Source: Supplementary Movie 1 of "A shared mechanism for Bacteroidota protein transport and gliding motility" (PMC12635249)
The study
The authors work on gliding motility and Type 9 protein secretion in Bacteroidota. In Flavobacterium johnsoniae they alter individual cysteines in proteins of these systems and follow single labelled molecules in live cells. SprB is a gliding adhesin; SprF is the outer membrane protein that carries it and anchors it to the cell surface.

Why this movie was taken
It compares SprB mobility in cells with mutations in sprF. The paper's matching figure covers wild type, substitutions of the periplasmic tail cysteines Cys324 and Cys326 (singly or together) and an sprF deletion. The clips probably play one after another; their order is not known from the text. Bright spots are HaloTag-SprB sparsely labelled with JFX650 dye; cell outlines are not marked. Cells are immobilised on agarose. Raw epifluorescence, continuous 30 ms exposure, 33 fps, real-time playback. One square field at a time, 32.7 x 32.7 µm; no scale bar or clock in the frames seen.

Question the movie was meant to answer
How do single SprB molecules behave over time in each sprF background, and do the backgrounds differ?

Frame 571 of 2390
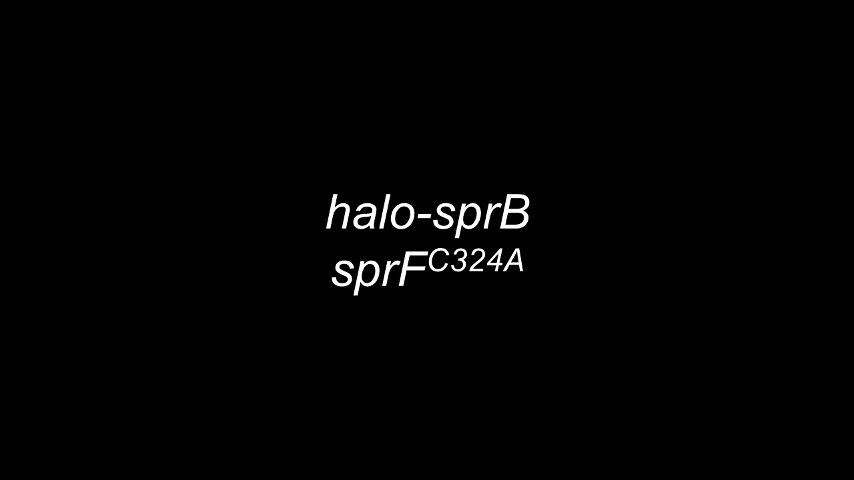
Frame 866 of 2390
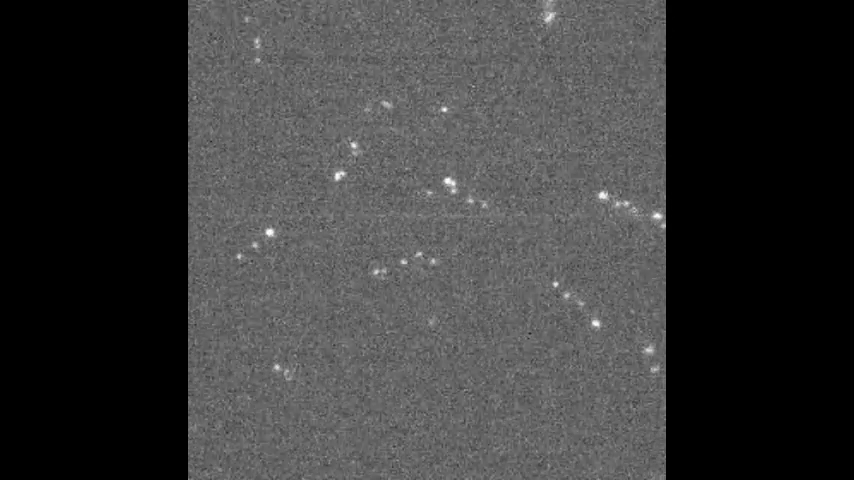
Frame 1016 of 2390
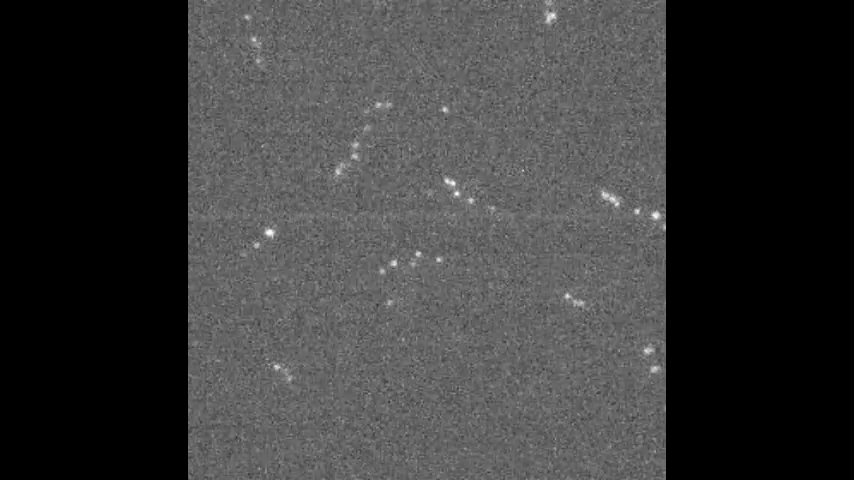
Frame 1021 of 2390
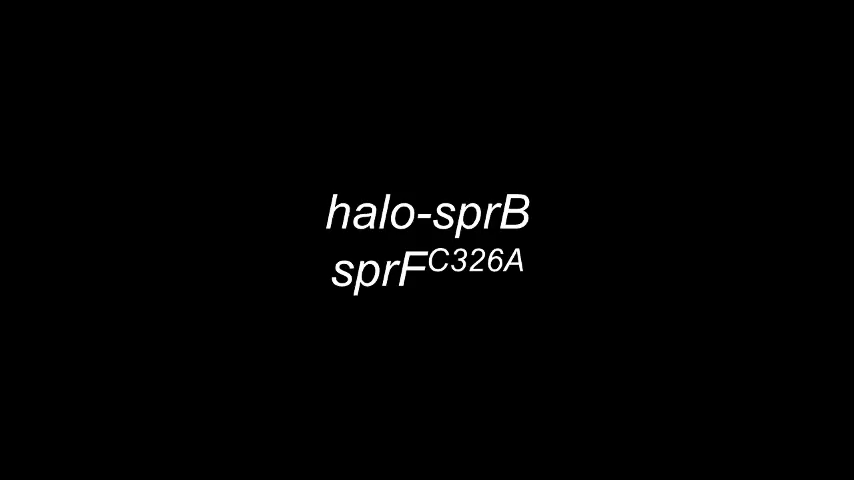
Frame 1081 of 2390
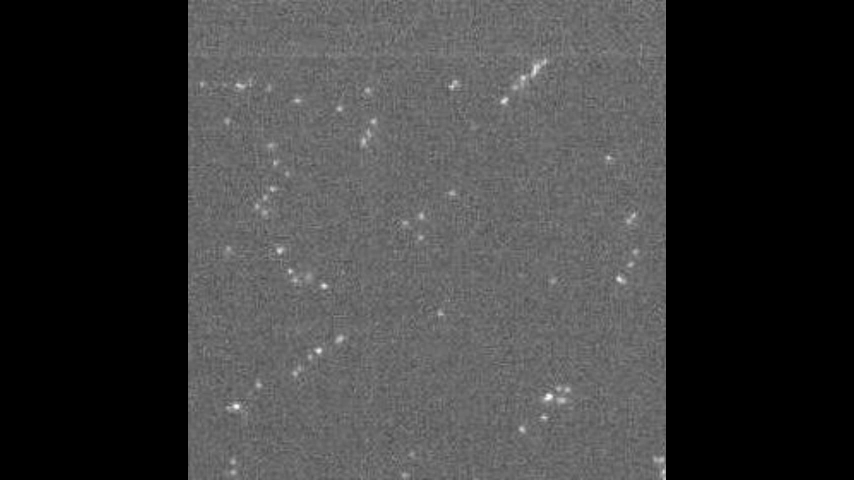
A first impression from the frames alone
A SprB molecule creeps steadily in one direction about fifteen times slower than the runners. Seen: from the sampled frames, the outermost focus moves away from fixed neighbours in every interval except the shortest. It separates from the neighbour beside it at 658 and is farther out at 725, 791, 858, 924 and 991, about 1.4 µm in about 10 s (roughly 0.14 µm/s). The bright cluster and the next focus keep their places, so stage drift cannot explain it. Earlier notes mention only a small late creep. Inference: this fits neither the runners (2-3 µm/s) nor full stalling. It may be a third state in which SprB drags weakly on a moving track, is nudged repeatedly by passing complexes, or moves under high load. Slow diffusion with chance persistence remains possible for one molecule.

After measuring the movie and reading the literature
A slowly shifting SprB molecule, cause unresolved
In a bacterium with an altered adhesin carrier, one surface adhesin molecule moved about 1.2 µm away from a fixed neighbour in 12 seconds with pauses and backward steps, and one track cannot tell slow random wandering, which the paper already mentions, from a weak steady pull.

What is missing comes first: the decisive test, motor inhibition, is not in these movies; only every fourth frame could be read; and this is one molecule. Cause and mechanism are untested.

What is seen: in the sprF C324A clip one SprB focus of 34 long slow tracks leaves a stationary neighbour at about frame 650 and ends 1.1-1.2 µm away by frame 1017. The neighbour moves 0.04 µm, so the stage did not carry it. The average is about 0.10 µm/s.

"Steadily in one direction" is only partly right. Window velocities run from +0.38 to -0.12 µm/s, there are pauses, and progress stops after about frame 953. At 0.4-s blocks 41% of moves are backward; at 1.2-s blocks none of 9 is.

Is it driven? Evidence splits. For slow diffusion: the MSD exponent is 1.10, net distance is 1.7 times that expected for its measured D, and a track this extreme is likely among 29 mobile slow tracks (74%) or the 11 in C324A (40%). The inner neighbour wanders and returns. The same criteria find 10 of 52 directed tracks in gldK C285S and 0 of 137 in sprF Cys and ΔsprF clips. For a weak pull: a jittering molecule on an anchor moving at 0.10 µm/s fits the full interval better than free diffusion, a gain matched by 0 of 200 simulated walks, and by 1% for the cleaner interval from 673. A diffusing anchor does no better. But those simulations do not allow for picking the focus or its axis; BIC reverses in three of four windows; and a simpler single-spot track of the same focus gains only 4.0 units, just under the 95th percentile of 2D walks. Three weaker C324A creepers are within the screen's false-positive range.

I still favour slow diffusion, at about 50%, with weak driving at about 25% and diffusion plus brief slips at about 17%. My first estimate was more confident; the model tests lowered it.

The source paper says that during stops SprB "could be either immobile or slowly diffusive", and Fig. 1e and Supplementary Fig. 2 show such scribbles and short runs. It gives no speeds or displacement curves for them in what I read. PMC9870892 reports varied SprB speeds and slowdown-and-stop, in functional strains and far faster. What remains is one track and an open question, to be settled by many full-rate tracks with an uncoupler.

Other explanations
1. Weakly driven creep at about 0.1 µm/s with tethered jitter: about 25%. For: model comparisons; 9 of 9 1.2-s blocks outward. Against: one molecule, exponent 1.1, advantage not robust to window or to single-spot fitting; no uncoupler test. Three other C324A tracks (net 0.30-0.44 µm, 0.02-0.04 µm/s) pass a creep screen, 0 of 86 in C326A and the double mutant do, but simulated walks pass the same screen in 1-15% of cases, so 3 of 34 is within chance.
2. Diffusion with one or a few brief slips on the track (about frames 929-953): about 17%. For: peak window 0.38 µm/s; the paper shows short directed runs with stops. Against: no clean run seen at 0.133-s sampling.
3. Stage drift: excluded; neighbours moved 0.04-0.2 µm.
4. Different molecules in succession, or a focus on a separate creeping cell: about 8%. Spot continuity argues against the first; without outlines the second is not testable.

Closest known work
PMC12635249 (opened; source and nearest): same strain, same slowly diffusive stops in words; not quantified. Left as new is only one measured track and an unresolved question whether it is biased.
PMC9870892 (opened): SprB at differing speeds (about 1.2 and 2.4 µm/s), slowdown-and-stop, stay-and-go, drag by the substratum. Differs: functional strains, antibody label, about ten times faster.
PMC8986121 (opened): gliding needs the proton gradient and it cites CCCP halting SprB; no slow state in the passages read.
PMC5147803 (abstract only): confined mobility of FepA and TonB by single-molecule tracking in E. coli.

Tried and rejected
Stage drift: rejected. Repeated frames: none, minimum difference 5.7 grey levels. Molecules blinking at successive sites: not supported. Constant-speed creep without jitter: not preferred over diffusion by BIC in three of four windows, a tie-level 0.3 in the other (against: BV -355.9, B -356.2). A check's population model fits failed numerically (BIC differences of several hundred) and are discarded; checks replace them. C324A-specific creep class: 3 of 34 pass a screen, but simulated walks pass at similar rates. gldK C285S slow movers are only a positive control; several have fixed or oppositely moving foci within 1 µm, yet linking of fast runners at the reduced frame rate may distort some.

